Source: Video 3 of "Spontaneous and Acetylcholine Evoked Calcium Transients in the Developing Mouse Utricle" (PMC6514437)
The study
The authors excise the utricle, a balance organ of the inner ear, from mice of different ages. They image calcium in its sensory epithelium, which contains hair cells, supporting cells and nerve endings, with and without applied drugs or transmitter.

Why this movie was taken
It belongs to the postnatal day 3 (P3) recordings in the baseline condition, and repeats Video 2 in a different animal. Gad2-Cre mice express the calcium sensor GCaMP5G (G5) and tdTomato in a subset of cells. Blue is resting G5 fluorescence (each pixel's minimum over the sequence); the paper identifies type I hair cells partly by their high resting signal. Green is the change in G5 fluorescence (ΔF/F), reporting changes in intracellular calcium. tdTomato is not shown. Single panel, one swept-field confocal plane; in Video 2 the plane cut the epithelium at a shallow angle, but whether it does here is not stated. Acquired at 10 frames per second; clock 0 to 100 s; axes in µm, field about 100 µm wide.

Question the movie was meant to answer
Without stimulation, does calcium change in the P3 utricle, and if so in which cells, for how long, and with what relation between cells?

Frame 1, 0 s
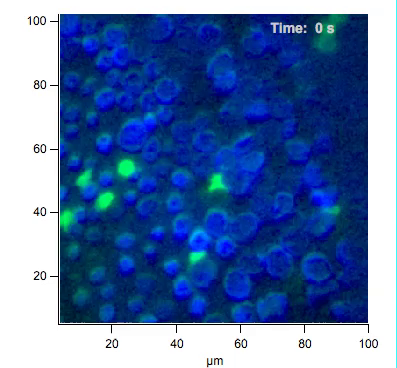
The utricle senses gravity and linear acceleration. Deflecting a hair cell's bundle opens mechanically gated channels, the cell depolarises, calcium enters through voltage-gated channels, and glutamate is released onto afferent endings, including the calyces that come to enclose type I cells. Supporting cells fill the spaces between hair cells, buffer their surroundings and, in other developing inner-ear epithelia, generate their own calcium signals through ATP receptors and release from internal stores. At P3 hair cells and synapses are still maturing, so this unstimulated recording tests whether the tissue produces calcium activity by itself.

Resting G5 outlines dozens of rounded cell profiles, some compact and some large and ring-like. The mix probably reflects different cell types and cutting depths; the brighter ones are candidate type I hair cells.

Most cells are near their calcium minimum, but a few already have strongly raised ΔF/F: a loose group of four at one edge, and isolated cells elsewhere. Two active profiles are wedge-shaped or concave and fit between round neighbours, which suggests supporting cells, though this is unproven. Adjacent cells stay mostly quiet, so activity is now cell-specific. One frame cannot show whether these signals are rising, falling or sustained.

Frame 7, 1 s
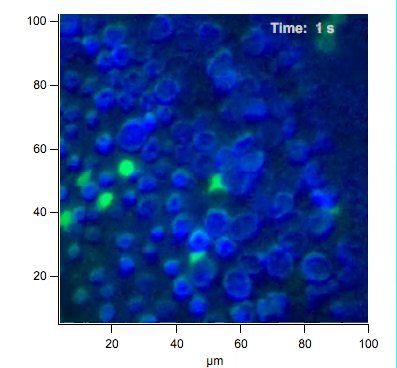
The wedge-shaped cell of the edge group is already clearing calcium while the other strongly active cells hold theirs. Its ΔF/F, measured above its surroundings, falls by about a fifth within roughly half a second. The ovoid and compact round cells do not fall, and the edge and concave cells lose less than a tenth. The whole background also dims by about a fifth, so most of the shared dimming is probably bleaching or another whole-field effect at the start of imaging. The compact round cell sits near the top of the display range, where a small decline could be hidden. The wedge-shaped cell's larger loss suggests real calcium clearance, probably by plasma-membrane and store pumps.

G5 decays with a half-time near 0.15 s [PMC8455828], so signals that stay up over this interval outlast one brief calcium entry; cytosolic calcium is probably being held up by continued entry or store release. No new cell clearly switches on, and quiet neighbours stay quiet, so there is no sign yet of a spreading wave. The interval is too short to exclude a slow one.

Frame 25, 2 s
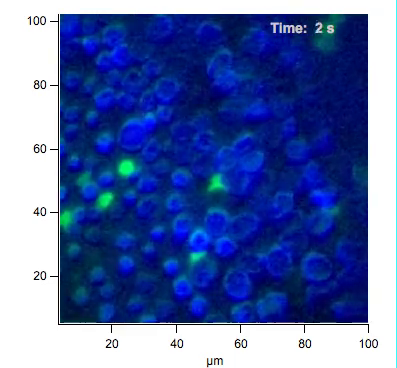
The wedge-shaped cell keeps clearing calcium while the other strongly active cells hold theirs. Its ΔF/F sinks steadily toward the surrounding level, continuing the decline of the previous second. The compact round cell remains near the top of the range, and its ovoid neighbour and the concave cell fade little. Because these cells share the same imaging conditions, bleaching alone cannot explain the wedge cell's larger loss. Extrusion and store uptake probably now exceed calcium supply there, whereas the others still have continued entry or release balancing removal. Different starting times could also put them at different phases of similar transients.

A weak new signal appears late in the interval at the far margin of the field, tens of micrometres from the active group. It could be the start of a transient in another cell, but it is too faint and diffuse to assign a cell type. Nothing lights up between it and the group, so a wave travelling through this plane is unlikely; independent onset fits better.

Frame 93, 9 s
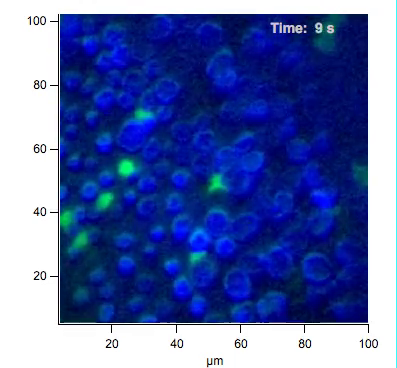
Supporting cells, judging by shape, are probably turning calcium signals on and off one by one and holding them for seconds. A new cell rises between about 2 and 3 s, squeezed against a large ring-like profile and its compact neighbour, and then stays raised while those rounder cells remain quiet. Near the end, another elongated cell beside the edge group rises in just over a second. The signal at the far margin builds more slowly, over about four seconds, into a defined patch. Meanwhile the earlier wedge-shaped cell returns to near the surrounding level, having lost half its excess calcium in under three seconds.

The compact round, ovoid, edge and concave cells stay raised for at least nine seconds. Such plateaus probably need repeated store release or continued calcium entry, though the source is untested. A triangular cell, wedged between a cell with high resting G5 and a large ring, declines steadily instead, so removal already slightly exceeds supply there.

The second new cell lies within about 10 µm of one active since the start, so delayed ATP or gap-junction signalling is possible; but scattered onsets and quiet cells between them favour largely independent activity.

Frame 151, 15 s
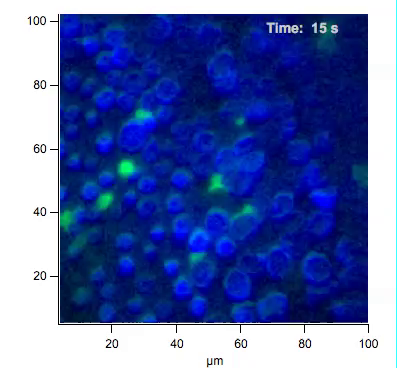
Single cells keep starting and ending calcium signals on their own schedules. The elongated cell that rose beside the edge group is now clearing: ΔF/F slides from about 12 s and is below half its peak by 15 s, slower than its rise. G5 itself decays much faster, so calcium supply probably tapers off while pumps work. Its round, ovoid and edge neighbours stay raised, as does the concave cell, now for 15 s, so their calcium is not tightly coupled to the elongated cell's.

Four sites then light up within 2.5 s and about 35 µm of one another. A faint patch rises near 11.6 s. A thin strip along the border of a large ring-like profile follows at 12.4 s and strengthens while the ring stays quiet; it is probably a supporting cell squeezed between neighbours, though part of a nerve ending is possible. A spot a few micrometres wide, perhaps a narrow process in cross-section, follows at about 13.6 s, and a faint site between spot and strip at 14 s. Local signalling is conceivable, since spot and patch are roughly 10 µm apart. But the distant strip fires before the sites nearer the patch, so no single front links them.

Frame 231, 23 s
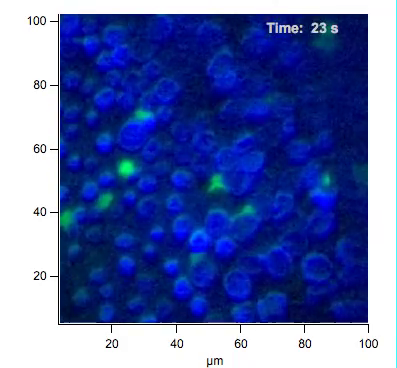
Calcium signals here run on at least two time scales. The small spot that lit near 14 s lasts only about three seconds and is gone by 17.5 s. That is brief for this tissue, but still far longer than G5's own decay, so even this site probably receives calcium for a second or more. It may be a nerve fibre or a thin process of a hair cell or supporting cell. Meanwhile the compact round, edge and concave cells stay raised, now for 23 s, which needs continued calcium supply, and the strip along the ring-like profile persists too. The ovoid cell has lost about a third of its signal, and the triangular cell more than half.

Around 20 s another narrow signal switches on within about a second beside a compact cell with high resting G5, a candidate type I hair cell that stays quiet itself. The slender shape suggests a supporting cell or nerve ending, and the signal is still on three seconds later. It lies tens of micrometres from the main active group, with nothing spreading between them. A fainter site about 30 µm away rises within a second of it and also persists.

The cell squeezed beside the large ring fades only slightly, and the elongated cell completes its recovery. Onsets and recoveries remain largely independent.

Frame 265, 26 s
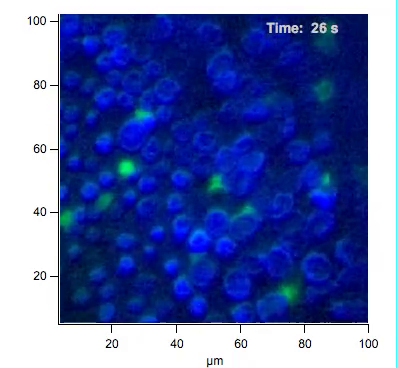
Two more sites raise their calcium without stimulation, and they follow different time courses. Near 23 s a rounded profile in a previously quiet region begins a modest rise, builds over about a second and holds. About a second later, a cell or process beside a large ring-like profile rises from barely detectable to strong in a little over a second, peaks just before 26 s and has only begun to fall. A dimmer fringe surrounds its core and spreads and persists with it. The fringe may be thin processes filling with calcium from the same cell, although out-of-focus light from another depth could also produce it. The ring itself stays quiet, so the active neighbour is probably another supporting cell; the rounded profile's type is unclear.

The two sites lie roughly 65 µm apart with no signal travelling between them, so their near-coincidence is probably chance.

The compact round and concave cells remain raised at 26 s, as does the narrow signal that began near 20 s. The ovoid cell has fallen to about half its peak, suggesting that its long plateau is giving way to clearance.

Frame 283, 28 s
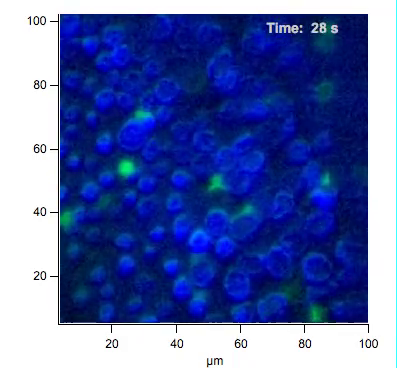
A supporting cell, judging by its position between rings, ends its calcium transient just as a site about 11 µm away begins one. The cell beside the large ring-like profile, strong at 26 s, fades over about two seconds to a dim patch, so its whole event lasted roughly four seconds. Pumps probably cleared a short burst of store release or entry. The second site becomes detectable around 27.4 s and is strong within half a second. Its onset follows that of the first by about three seconds, or 3 to 4 µm/s. In adult cochlea, gap-junction waves run at 1 to 3 µm/s and purinergic ones near 7 µm/s [PMC6312409], so either route is conceivable; but nothing visibly crosses between the sites, and chance remains possible.

The ovoid cell drops to about a quarter of its peak, ending a plateau of more than 25 s, while its compact round neighbour stays high, which again argues against tight coupling. A faint signal also appears against a compact cell, and a fainter rounded one appears in a quiet area; both are too weak to classify.

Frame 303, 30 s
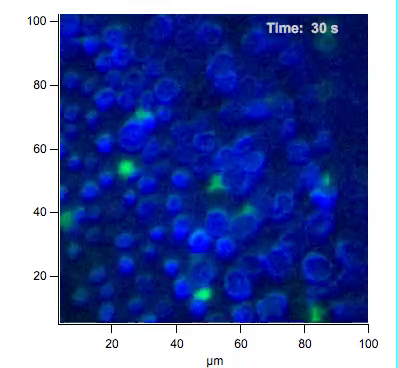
A cell or process wedged against compact cells with high resting G5 switches on its own calcium signal. The faint signal noted there at 28 s was its start: ΔF/F climbs from just detectable to near the top of the range in about one second, by 29 s, and holds through 30 s. So quick a rise to a plateau would suit store release through IP3 receptors, where calcium promotes further release, although opening of calcium channels could look the same at this resolution. The adjacent compact cells, candidate type I hair cells, stay quiet, so this is probably a supporting cell or nerve ending.

Elsewhere, clearance wins. The rounded profile active since 23 s peaks by about 25 s, then fades gradually and is down to about a third by 30 s. The faint rounded signal in the quiet area disappears after about two and a half seconds, and the ovoid cell completes its recovery. The compact round, edge and concave cells stay raised, now for 30 s. The new onset has no visible spread to neighbours, again favouring independent activity.

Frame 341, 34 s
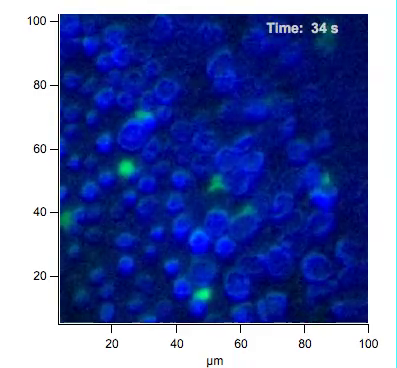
Calcium removal dominates this interval, and no cell clearly begins a new signal. The site that started near 27.5 s, second in the possible pair beside the large ring, declines steadily from about 31 s and is nearly at its surroundings by 34 s. Its rise took about a second and its fall three to four, as expected if a short burst of entry or release ends and pumps then do most of the work. It passes no visible signal on, so the earlier pair looks less like part of a travelling wave, though one local interaction remains possible. The rounded profile active since 23 s also finishes recovering, as does the patch at the far margin, after some 30 s, and the triangular cell falls below a fifth of its starting level.

By contrast, the cell or process wedged against candidate type I cells stays near the top of the range, now for about five seconds, so its steep rise led into a plateau. The compact round, edge and concave cells remain raised at 34 s. Brief and sustained signals thus coexist under the same conditions, probably reflecting different cell types or calcium sources.

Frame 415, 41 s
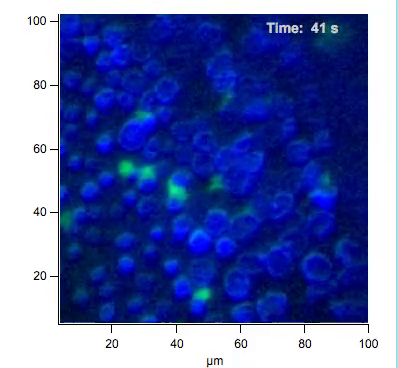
Two neighbouring sites now switch on in quick succession, the best candidate so far for local signalling between cells. Between about 38.5 and 40 s, calcium rises beside the compact round cell, against a compact cell that stays quiet. About a second later, while this first site is already strong, a second one roughly 11 µm away goes from weak to strong in half a second, filling the gap between two quiet compact cells. Its shape suggests a supporting cell. The spacing and delay imply about 9 µm/s, close to the roughly 7 µm/s of ATP-dependent waves in adult cochlea [PMC6312409], but no signal bridges the gap and coincidence remains possible. The compact round cell was active long before, so its plateau alone does not explain the timing.

Elsewhere, a slender process or cell beneath a ring-like profile rises near 36 s and stays weakly active, while a cell at the field edge rises and fades within about three seconds. A faint rounded cell flickers on for about a second near 34.5 s and again near 38 s, the first repeat in one place. The long-lasting strip beside another ring weakens, so clearance is finally gaining there.

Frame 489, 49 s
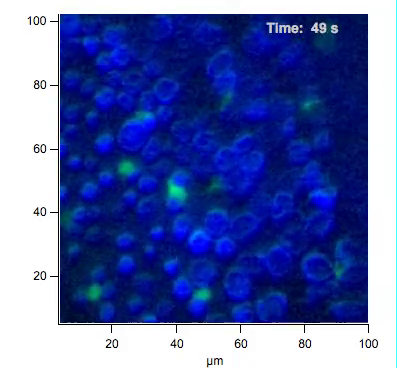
The two neighbouring sites that switched on in sequence around 40 s now part ways, so even if one triggered the other, each controls its own duration. The first, beside the compact round cell, declines from about 43 s, has lost two thirds by 46 s and reaches its surroundings near 48 s, a transient of about seven seconds at half height. The second holds a strong plateau through 49 s, so its calcium supply does not depend on the first staying active. The compact round cell also remains raised but is now at about 60% of its peak, and the concave and edge cells are down to a third or less as clearance gains. The strip beside another ring finishes its recovery, and the narrow signal beside a candidate type I cell, on since 20 s, nears the end of its own.

New activity keeps arising elsewhere. A streak-like signal in a quiet region emerges near 44 s, is clear by 45 s and persists; it may be a thin process or nerve ending. Between about 48 and 49 s, a small, roughly round profile and a slender site beside a large ring-like cell both rise. They lie over 70 µm apart with nothing travelling between them, so coincidence is likelier than a wave.

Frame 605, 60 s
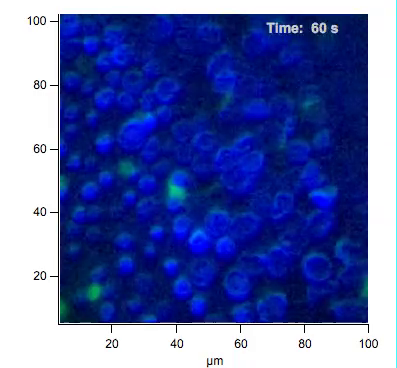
Calcium clearance now gains on several long plateaus. The compact round cell dims steadily to about a third of its peak by 60 s, after a minute of elevation; the edge cell recovers and the concave cell loses most of its remaining signal. The cell or process wedged against candidate type I cells, on since 28 s, had been slipping gradually; it passes half its peak near 54 s and recovers by 60 s. A decline that begins slowly and ends faster is not what pumps alone would give after supply stops, so entry or store release probably tapers first and then ends, though a near-saturated sensor or display would exaggerate that shape.

The pair that rose together near 48 s separates: the slender site beside the large ring peaks about 50 s, then is nearly gone by 55 s, while the small round profile stays strong through 60 s. This supports coincidence over shared drive.

New signals appear in cells or processes cut by the field's edges, near 53, 57 and 60 s. The first lies about 12 µm from the round profile but follows its onset by nearly five seconds, slow for a wave, and nothing crosses between them. Their sources may lie outside the field. A faint slender signal also rises deeper in the tissue near 59 s.

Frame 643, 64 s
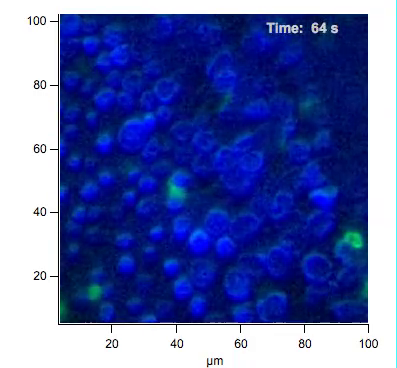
One cell starts a calcium signal while the longest-lasting one ends. Next to a ring-like profile near the tissue margin in view, ΔF/F becomes detectable at about 62.5 s, reaches half its level near 63 s and is high by 64 s, climbing fastest at first and then more gently. This could be rapid store release or voltage-gated entry; the time course alone cannot tell them apart. The signal is lobed, with a darker patch inside, perhaps a nucleus that excludes G5. It presses against the ring, which stays quiet, so a supporting cell is likely but unproven. A signal at the nearby field edge, about 15 µm away, was already active, but nothing visible links them.

The compact round cell, active since the start, now clears calcium almost to its surroundings, and the cell squeezed beside the large ring, on since about 2.5 s, also finishes. The edge signal that began near 60 s is already over, a transient of about two seconds. The cell between two compact cells keeps its plateau, now about 24 s long and at some 70% of its peak, and the small round profile that rose near 48 s also stays raised. Clearance remains cell-specific.

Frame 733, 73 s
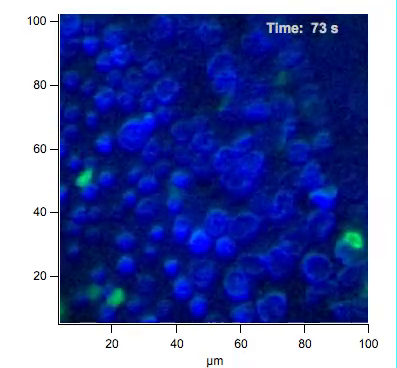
The wedge-shaped cell of the edge group, quiet since about 6 s, fires again: the same shape in the same place, between small compact profiles that stay quiet, rises from about 72.2 s and is near its peak by 73 s. A cell can therefore clear its calcium, rest for over a minute and restart without stimulation. Almost together with it, a second cell or process switches on, about 0.4 s later and 38 µm away, with quiet cells between them, so coincidence is likelier than a wave. That one lies about 7 µm from the small round profile active since about 48 s, which has been fading for several seconds, so its activity alone does not explain the new onset. Cell types remain uncertain.

Other sites change more modestly. A faint site beside a ring, briefly active near 57 s, repeats for about four seconds from 64 s. A weak signal near the tissue margin starts at about 68 s and holds.

The cell between two compact cells falls through half its peak near 71 s and then drops quickly, ending a plateau of about 30 s as calcium supply falls below pumping. The lobed cell beside the ring stays high for about ten seconds. Its darker patch partly fills in, which weakens the idea of a nucleus lacking G5; calcium spreading inward or a small focus shift could explain this.

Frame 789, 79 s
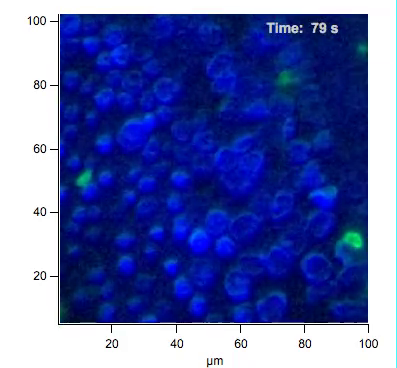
The two cells that switched on together near 72 to 73 s now part ways, which supports separate control rather than a shared drive. The one beside the small round profile peaks around 74 s, falls mainly between 75 and 77 s, and is nearly at its surroundings by 78 s, a transient of about five seconds. The wedge-shaped cell loses only about a quarter through 79 s. In its first event, at the start of the recording, it lost half in under three seconds, so the same cell clears at very different rates; pumps alone do not set the duration, and entry or store release is probably sustained this time. The small round profile also finishes its roughly 30-second plateau near 78 s. It was already fading before its neighbour rose, so their similar end times need not mean coupling.

The weak site near the tissue margin, on since about 68 s, steps up again at about 75.7 s, nearly doubling within a second, and spreads. A second release in the same cell, or an overlapping neighbour joining in, would fit. Another signal switches on at the field edge about 0.3 s before that step and 25 µm away. Nothing visible crosses between them, and such a delay would be too short for a slow ATP wave. The lobed cell stays high, now for about 16 s, while its ring-like neighbour remains quiet.

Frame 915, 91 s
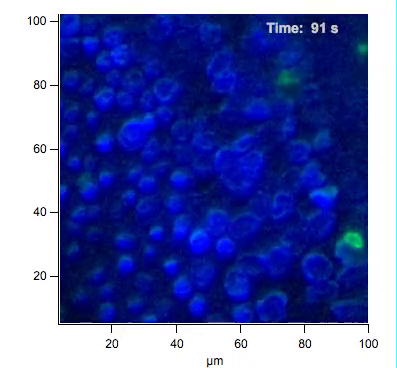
Calcium activity thins to a few sustained signals, and no cell visibly begins a new lasting one. The wedge-shaped cell, on since about 72 s, is ending its second event: ΔF/F slides over some 15 s and then drops faster, to about a fifth of its peak by 91 s. The final drop takes only about two seconds, much like its clearance at the start of the recording. So its pumps probably work at a similar pace both times, and a longer-lasting supply explains the longer event. Its partner in that near-simultaneous onset lasted only about five seconds, further weakening a shared drive. Bleaching alone cannot explain the decline, because the lobed cell beside the ring stays bright, now for about 28 s, although display saturation could hide a small loss.

A faint signal between larger profiles comes and goes within about three seconds near 82 s. The patch near the tissue margin and the field-edge signal persist, so their calcium supply still roughly matches removal. The wedge cell's compact neighbours, candidate type I hair cells, stay quiet throughout, showing no sign that the long signal beside them recruits them.

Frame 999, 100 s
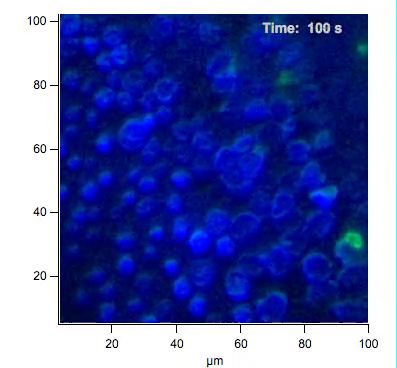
The P3 epithelium ends the recording still generating calcium signals without stimulation, though fewer are strong than at the start. The wedge-shaped cell clears its last excess calcium by about 93 s, an event of about 20 s, while its compact neighbours stay quiet. Between 96 and 97 s a modest signal rises along the border of a ring-like profile and has lost about a quarter by 100 s. Its narrow shape suggests a supporting-cell process or nerve ending; the nearest active patch is roughly 16 µm away, with nothing visible crossing between them. In the last half second a small spot begins to rise on the border of another large ring, too late to show its course.

The lobed cell stays high for about 37 s and loses about a fifth, and the margin patch and field-edge signal persist slightly more weakly, so calcium supply there still nearly matches removal.

Over the whole 100 s, events last from about a second to about a minute, mostly with independent timing, and at least one cell fires twice. Supporting cells are the likeliest source of many, judging by shape; occasional local signalling remains possible, but no wave crosses this plane. Without the tdTomato channel or drugs, cell types and calcium sources stay unproven.

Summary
The utricle's hair cells turn bundle deflection into calcium entry and glutamate release, while supporting cells surround them and can make their own calcium signals. In this unstimulated P3 epithelium, scattered cells or processes raise and clear calcium on separate schedules. A group of four and several isolated sites are active at 0 s. The wedge-shaped cell recovers by about 9 s, its ovoid neighbour by about 30 s, and the compact round cell only by about 64 s. Meanwhile new sites switch on, including a spot lasting about three seconds near 14 s, a steep onset near 28.5 s that becomes a plateau, and two neighbours firing in sequence at 39 to 41 s. A lobed cell rises near 63 s and stays high to the end. The wedge-shaped cell fires again at 72 s, this time for about 20 s. Long plateaus require supply, by entry or store release, to balance pumping; recoveries show removal winning. By 100 s only a few signals remain.

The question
Partly answered. Calcium clearly changes without stimulation: different sites are active at 0, 15, 34, 64 and 100 s. Events last from about one second to at least a minute, and the longest are cut off by the recording's start or end. Timing is mostly independent, and no wave crosses this plane. Among 39 onsets, seven pairs fell within 20 µm and 3 s of each other; shuffled timing gives about four, so local clustering is not distinguishable from chance. The sequence at 39 to 41 s, about 11 µm and one second apart, could still be local signalling. Which cells respond is less certain. Shapes and positions between quiet profiles suggest mainly supporting cells, to which the authors assign the signals in Video 2. But in P6 utricle, intense ATP-evoked transients longer than 20 s were assigned to putative calyces around type I cells [PMC8455828], so nerve endings or hair cells cannot be excluded. Without tdTomato, other planes or drugs, identity, cause and coupling remain unproven.

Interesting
First, several strongly active cells have little resting G5: the compact round and lobed cells lie in the dimmer third of the field, though a few active sites do not. Active cells may rest at low calcium or express little sensor, and a low baseline also inflates ΔF/F. I am fairly confident of the pattern, not its cause. A ratiometric sensor with cell-type markers would test it.

Second, event length is not fixed even within one cell: the wedge-shaped cell lost half its signal in under three seconds at the start, but took about 13 s from its peak in its second event. Different cells differ too: the site rising near 27.5 s recovers by about 34 s, while the lobed cell holds for 37 s. One trigger with different sustaining supplies is possible, but this is a guess. Emptying stores, removing external calcium and blocking calcium channels would separate the sources.

Third, activity declines: about ten onsets in each of the first three 20 s periods, then six and three, with the last strong signals toward the tissue margin. Recovery from excision, or illumination onset, might have driven the early activity; bleaching may contribute, since the background dims throughout. Video 2, at the same age, fluctuates rather than declining steadily, so my confidence is low. Longer, repeated recordings with delayed or dimmer illumination would test this.

